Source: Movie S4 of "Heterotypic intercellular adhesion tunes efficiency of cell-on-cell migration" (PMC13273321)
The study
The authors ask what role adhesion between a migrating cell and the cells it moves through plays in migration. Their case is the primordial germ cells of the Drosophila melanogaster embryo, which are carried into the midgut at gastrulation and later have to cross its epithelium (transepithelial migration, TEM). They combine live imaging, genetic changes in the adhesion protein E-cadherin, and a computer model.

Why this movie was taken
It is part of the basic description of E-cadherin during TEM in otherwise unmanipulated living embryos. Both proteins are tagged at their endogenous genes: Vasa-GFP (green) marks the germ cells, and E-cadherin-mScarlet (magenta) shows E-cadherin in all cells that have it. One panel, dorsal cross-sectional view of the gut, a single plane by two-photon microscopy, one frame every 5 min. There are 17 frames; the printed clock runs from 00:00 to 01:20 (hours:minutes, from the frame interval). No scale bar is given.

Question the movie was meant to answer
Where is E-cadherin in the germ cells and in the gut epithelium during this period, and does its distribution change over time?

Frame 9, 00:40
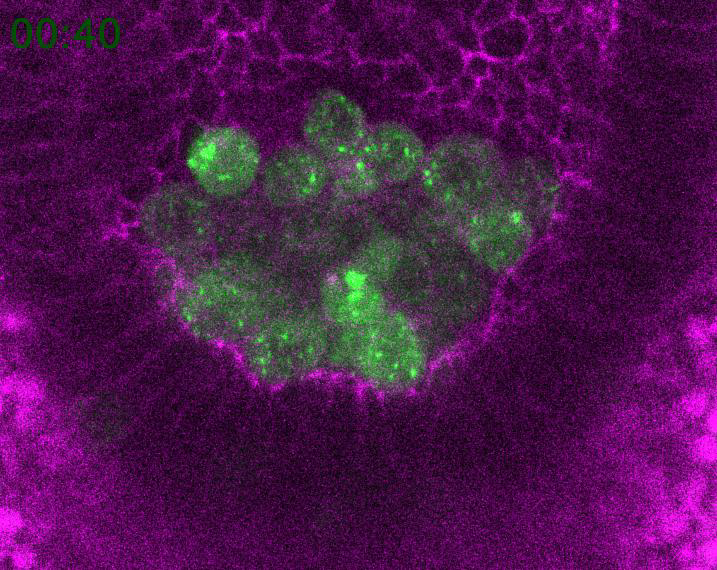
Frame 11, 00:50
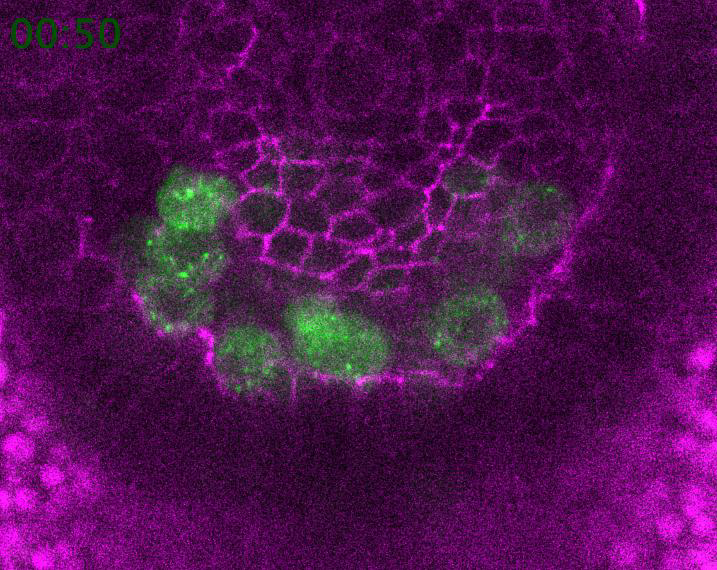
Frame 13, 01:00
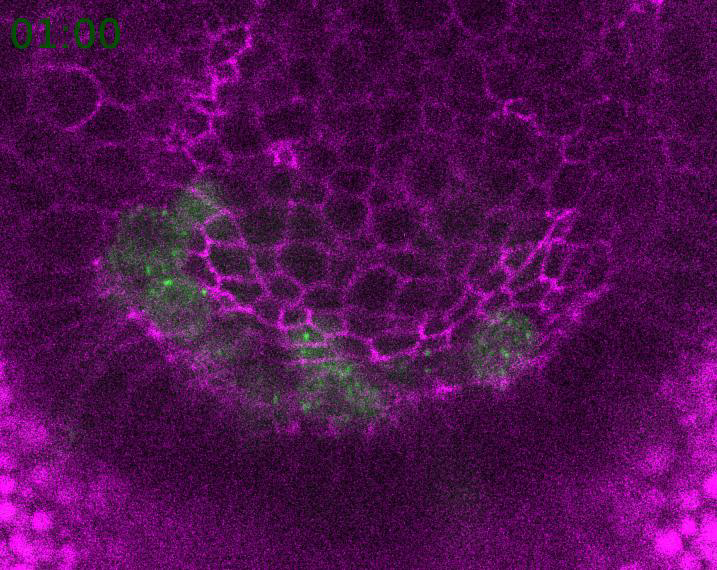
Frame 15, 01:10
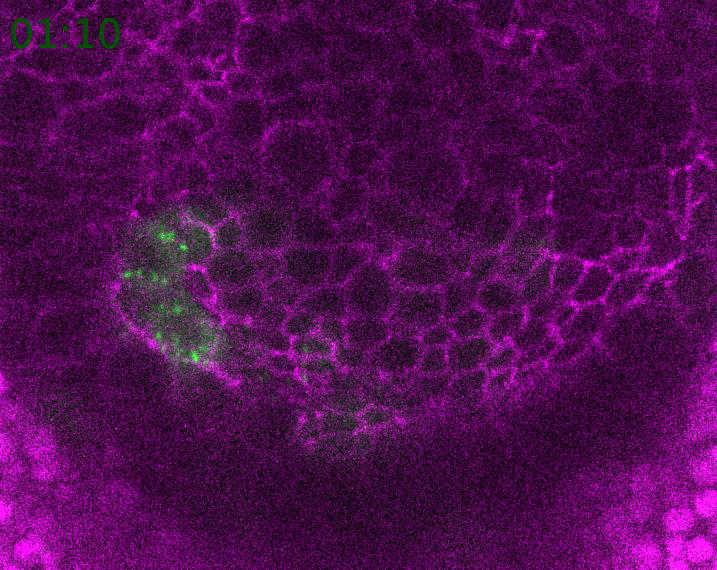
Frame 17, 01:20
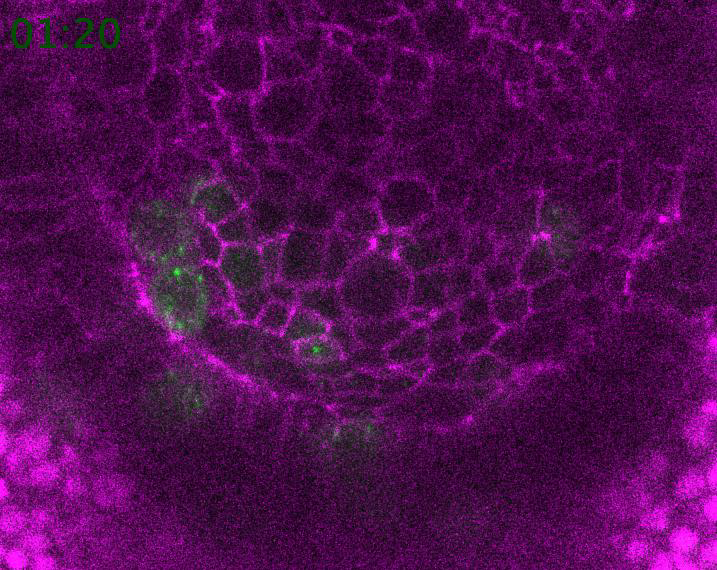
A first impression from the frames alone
A Vasa-positive body moves outward through a small nest of E-cadherin outlines and ends basal to the E-cadherin line. Seen: Vasa haze lies at the wall at 01:00 and 01:05. At 01:10 it lies among unusually small E-cadherin-outlined polygons that bulge slightly basally. At 01:15 it shows puncta, and at 01:20 a faint body lies just basal to a long E-cadherin line. Inference: the germ cell may be surrounded by E-cadherin contacts while lodged in the wall, either in a junctional pouch or in ordinary contacts between it and midgut cells. The movie would then show crossing through retained E-cadherin contacts with local resealing, not through a gap. The caveat is that the plane grazes the wall here, so drift of two separate cells could mimic it.

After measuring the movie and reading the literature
Germ-cell signal sinks past the gut's junction line
At one place in one movie, faint germ-cell signal ends up on the outer side of the gut's E-cadherin line, but several cells overlap there, the signal is out of focus at the key moment and the small outlines could not enclose a germ cell, so passage of one cell through a pouch that reseals is not shown.

Drosophila germ cells leave the embryonic gut by passing between its epithelial cells. The first reader saw one move through a nest of small E-cadherin outlines and end outside the E-cadherin line, and proposed crossing through retained contacts with resealing.

The test this needs, one cell followed in depth, cannot be run on a single plane every 5 min. What can be seen is an outward shift at one site in one movie. Measured against the outermost E-cadherin, the Vasa signal gains 18-39 px (about 3-6 um) between 00:50 and 01:20 in 16 of 16 threshold pairs, and ends outside the line in 15 of 16. The bulge of the line is less sure: from 01:10 to 01:20 it falls against the right flank in 4 of 4 thresholds and against the left in 3 of 4, but remains 13-24 px against the left, and a bulge was already there at 00:55-01:00. My first, single-threshold numbers overstated both.

The nest and the single body fare worse. At 00:55 the signal is already a clump of about three lobes; the lower blob is about twice a germ cell's area at 01:00-01:05, and its centre jumps sideways by 20 px. At 01:10, the frame on which the nest rests, the body has no in-focus puncta while E-cadherin lines over it are sharp, so the two probably lie at different depths. The polygons are 3-5 um across, too small to enclose a 10 um germ cell, and are not outliers: 5 in the nest against 60 others. Vasa signal lies outside the line at a second site on the left flank without the bulge sequence, and other basal bodies come and go in the dark zone from the first frame. Doubling by scan motion was tested and not upheld.

"Basal to the line" is not outside the gut. The line is most likely the apical belt: Figs. 1E and S6 show wild-type germ cells deep in the wall below a continuous apical line.

The source paper says of this movie that epithelial E-cadherin moves laterally as germ cells enter, illustrated at 00:50, and cites earlier imaging of crossing without visible space. Related work finds E-cadherin kept on germ cells as they separate. The general idea is therefore in print; only a possible bulge-then-flat sequence is left, unestablished, with no repeat in the one other testable movie. I favour overlapping germ cells entering the wall in a grazing section (70%), with a true push-and-close passage at 12%. Its cause and route are untested. The authors' volumes could settle it.

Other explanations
1. One germ cell pushes the belt outward, passes between apices that keep E-cadherin, and the belt closes behind it (12%). For: outward gain 16 of 16; right-flank bulge drop 4 of 4. Against: identity not traceable, a bulge remains against the left flank, sequence seen at 1 of 2 sites.
2. The 01:15-01:20 body is another cell entering the plane (12%). For: basal Vasa bodies appear and fade in the dark zone from frame 1 without crossing in plane (a check montage); x jumps 20 px. Against: y position is continuous.
3. Outlines are a pouch or a germ cell rim round the cell (4%). For: the paper measures E-cadherin at germ cell-epithelial contacts. Against: several polygons fit inside one germ-cell footprint and none encloses it.
4. Scan-motion ghosting makes the polygons (2%). For: frame 13 slats (correlation 0.28 at 17 px) and a Vasa doublet with the same spacing. Against: frame 15 nest correlation at most 0.11; whole-row test no stronger than in other frames.

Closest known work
Nearest: PMC13273321, the source (opened). Same: crossing, E-cadherin contacts with the epithelium, germ cells basal to an apical line, this very movie. Left as new: only a possible bulge-then-flat sequence at one site, not established.
PMC7479147 (opened, passages): the same germ cells under two-photon; E-cadherin stays on their surface as they separate, then they cross individually as the endoderm undergoes EMT. Differs: concerns separation, not passage through the belt.
PMC4557277 (opened, passages): midgut cells keep E-cadherin and closely aligned membranes with few visible junctions. Differs: later midgut migration.
PMC9281564 (opened, passages; review): apical-lateral junctions dissolve in the posterior midgut EMT from stage 10. Context only.
Seifert and Lehmann 2012 and Kunwar 2008 are cited in PMC7479147; my searches did not return them and they were not read.

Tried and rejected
Ghosting: repeated-row tests not stronger in frames 13 and 15 than elsewhere. Whole-frame autocorrelation: uninformative. Registration of yolk and polygons: errors 0.86-0.98, unusable, so drift was handled only by measuring against the local E-cadherin edge. Abnormally small nest: not supported. Single-threshold edge: replaced by a sweep, which kept the direction but lowered the typical distance and weakened the bulge. Bleaching is not excluded, but puncta returning in frames 16-17 point to focus for this body.

